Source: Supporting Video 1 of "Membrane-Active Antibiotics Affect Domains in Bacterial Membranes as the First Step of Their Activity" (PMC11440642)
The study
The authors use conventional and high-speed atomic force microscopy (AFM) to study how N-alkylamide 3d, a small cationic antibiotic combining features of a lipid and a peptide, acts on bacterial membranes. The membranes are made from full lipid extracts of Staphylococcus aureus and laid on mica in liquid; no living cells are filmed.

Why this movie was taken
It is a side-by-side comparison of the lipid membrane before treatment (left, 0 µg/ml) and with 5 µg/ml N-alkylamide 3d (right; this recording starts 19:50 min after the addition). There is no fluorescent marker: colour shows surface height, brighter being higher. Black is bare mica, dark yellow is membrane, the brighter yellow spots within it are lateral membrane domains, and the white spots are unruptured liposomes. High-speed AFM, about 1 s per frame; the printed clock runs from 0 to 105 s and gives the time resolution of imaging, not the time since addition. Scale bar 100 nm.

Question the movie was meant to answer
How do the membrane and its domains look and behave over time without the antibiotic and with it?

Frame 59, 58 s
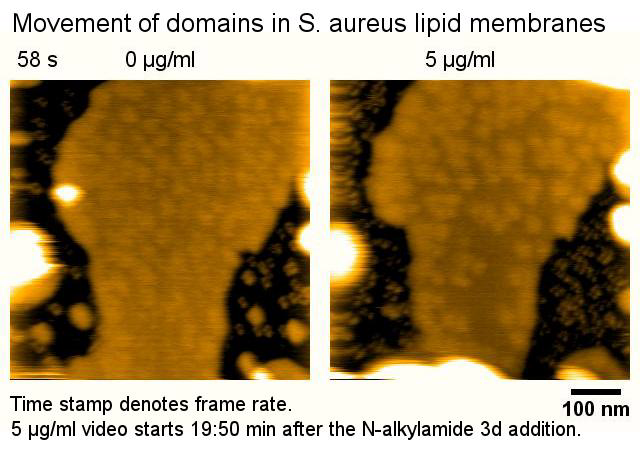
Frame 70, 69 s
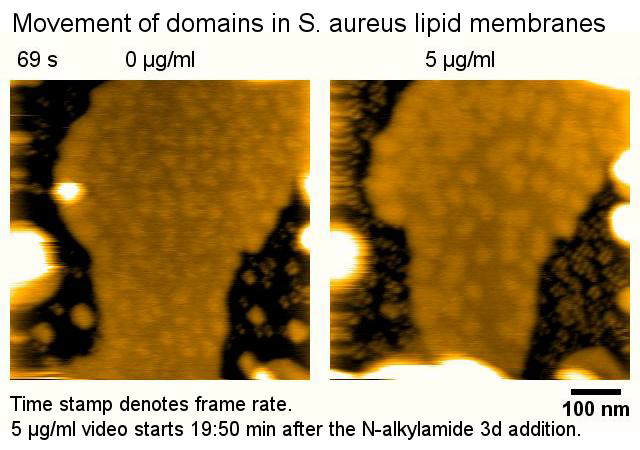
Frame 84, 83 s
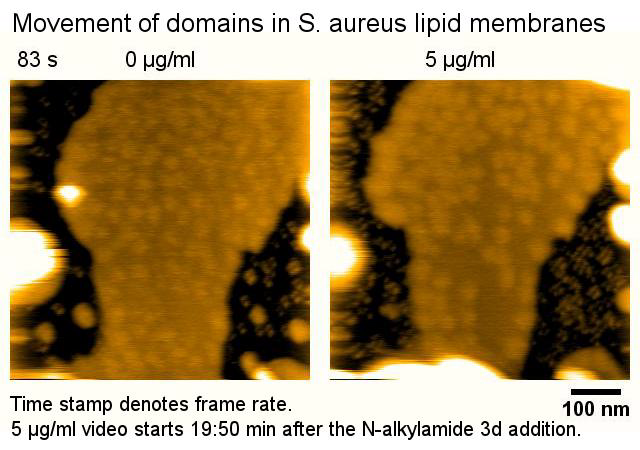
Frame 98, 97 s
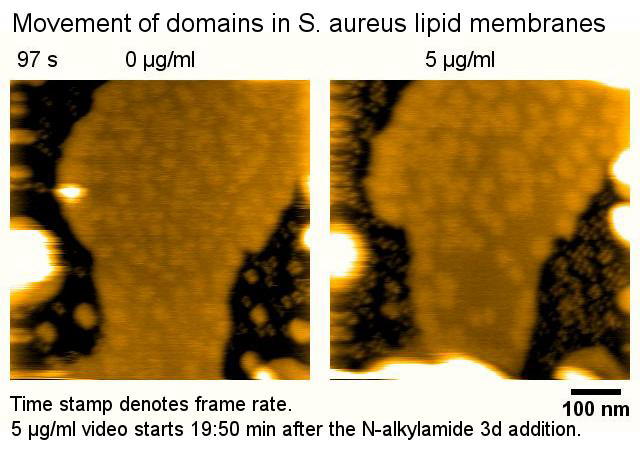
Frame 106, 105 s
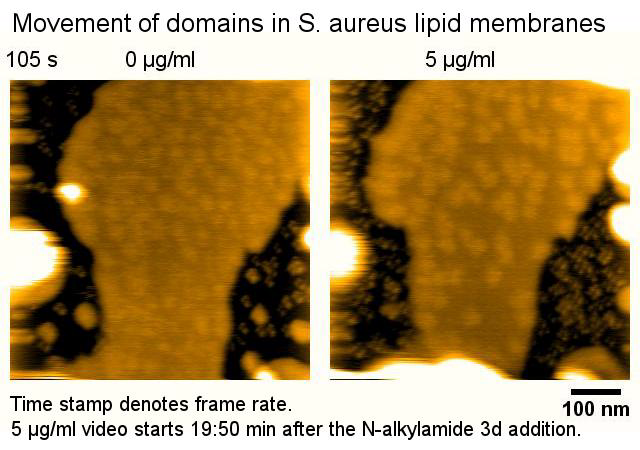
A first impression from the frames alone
Crowded and nearly empty domain areas meet at a fairly abrupt border, like a dense and a dilute phase of domains. Seen: around 57-58, 83-90 and 96-99 s, closely and rather regularly spaced domains in the broad part give way to almost bare matrix in the neck within about one or two domain spacings, while individual domains stay separate. Established: particles with short-range repulsion and weaker longer-range attraction can coexist as dense and dilute phases without fusing. Inference: the drug may add such an attraction (membrane-mediated, or electrostatic from bound cationic drug), so domains would condense as a 2D fluid. This differs from slow random fluctuation, which should give graded borders and no preferred spacing.

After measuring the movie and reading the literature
Bare membrane neck: local depletion, not shown condensation
In the one antibiotic-treated membrane filmed, a patch of the narrow neck became nearly free of domains for about 18 seconds, more than simple repulsion between domains predicts, but the crowded part stayed as evenly spread as repelling domains would be, so the emptying looks tied to that place and its cause is unknown.

What was not shown comes first. I found no evidence that specifically supports dense and dilute phases, but the hole is also larger than simple repulsion explains, and no model that I ran reproduces all of it.

In the one treated sheet, the neck empties during the movie. A domain-free circle of about 62 nm radius or more is present in 13 of 18 frames from 83 to 100, in 0 of the first 45, and in 1 of 106 untreated frames. It lies at matrix level beside resolved rim domains in the same scan lines, so it is not blur, drift or flattening. Domains are partly back by frame 106.

The border is not unusually abrupt: outside the hole, density recovers no faster than among hard discs. The local-density histogram has one peak, though neck and broad part drift apart late. The even spacing is present before the drug.

Is the hole chance? Hard discs gave it in 3 to 12 of 24 runs, but their spacing is wrong. Soft repulsion fitted to the spacing gave it in 0 of 46, and the neck deficit in 0 of 46. Something more is needed. Attraction of 1 kT gave such holes in 5 of 30 runs but the neck deficit in only 1 of 30. The broad part, where condensation should show, is no more clumped than repelling domains (0.274 measured, 0.299 repulsive, 0.325 with attraction; overlapping spreads), and its density stays at about 4.2 per circle while the neck falls from 3.7 to 2.9.

The excess therefore belongs to a place. The neck was already poorer before the drug (1 of 25 runs as low), early holes also favour it (27 of 45 frames), and the paper's Figure S5 shows its right side bare again at 17 ug/ml. Edge pinning, substrate or local dissolution could do this; none was tested successfully, and a constant penalty in the neck was not enough (0 of 28). What the drug clearly changes is speed: frame-to-frame correlation rises from 0.09 to 0.49.

The source paper already states slowing and 'clustering' for this movie, and the group's AMC-109 paper reports domain accumulation. What remains is a narrow observation, in a neck holding eight domains, that the emptying is local. The deposited raw heights and large patches away from edges would decide between place and attraction.

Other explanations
1. Pure fluctuation of repelling, slowed domains, about 20%. Against: with soft repulsion fitted to g(r), a hole as large and lasting occurs in 0 of 46 runs, whole-sheet Fano as high in 2 of 46, late neck deficit in 0 of 46. For: hard discs match holes in 3-12 of 24 runs and Fano in 4-20 of 24, depending on disc size and frozen rims, but their g(r) peaks at 14-16 px instead of 22-24, so this is the weaker test. Neck deficit with hard discs: 5 of 100.
2. Drug-induced attraction, dense and dilute phases (the reader's), about 12%. For: adding 1 kT (15-30 px) to soft repulsion gives such holes in 5 of 30 runs and Fano in 11 of 30; 0.5 kT gives holes in 3 of 46. Against: no excess in the broad part, no rise in its density, the late neck deficit in only 1 of 30 runs at 1 kT, and no sharper border. Attraction of 1 kT or more on 21 px hard discs gives Fano 0.62 or more, well above the data, but that strength limit depends on the model.
3. Local dissolution starting in the neck, counted as one form of the preferred account. For: Figure S5; falling neck, flat broad part. Against: domains partly return by frame 106.
4. Imaging artefact, about 5%. Against: hole at matrix height with resolved rim domains in the same lines.

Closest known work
PMC11440642 (source, opened): same movie; slowing and clustering stated. What is left: the hole is confined to the neck, grows during the movie, and exceeds fitted repulsion.
PMC10328936 (passages opened): nearest other paper, same group and lipid extract, AMC-109; domains 'accumulate together' within tens of seconds, then dissolve; benzalkonium chloride also clusters them. Same: cationic agent, clustering by HS-AFM. Differs: other drug; place and forces are not addressed in the passages read.
PMC4472082 and PMC2704371: abstract openings only, not opened; leads on domain forces and on attraction with repulsion.

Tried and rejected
First report concluded that ordinary repulsion explains the hole, from hard discs. Rejected on checking: hard discs do not fit g(r), and fitted soft discs do not make the hole. First detection threshold understated the deficit; replaced. Static hard discs exceeded late treated Fano or fell below it depending on size (late 0.45 at 26 px against 0.48, 0.40, 0.37). Drift, repeats, blur and flattening checked. Limits: soft fit is approximate (g(r) rms 0.07-0.08), simulated correlation at 16 frames is 0.05-0.06 against 0.12 measured, 14-24 runs per setting, windows chosen after seeing the movie, compressed colour input.

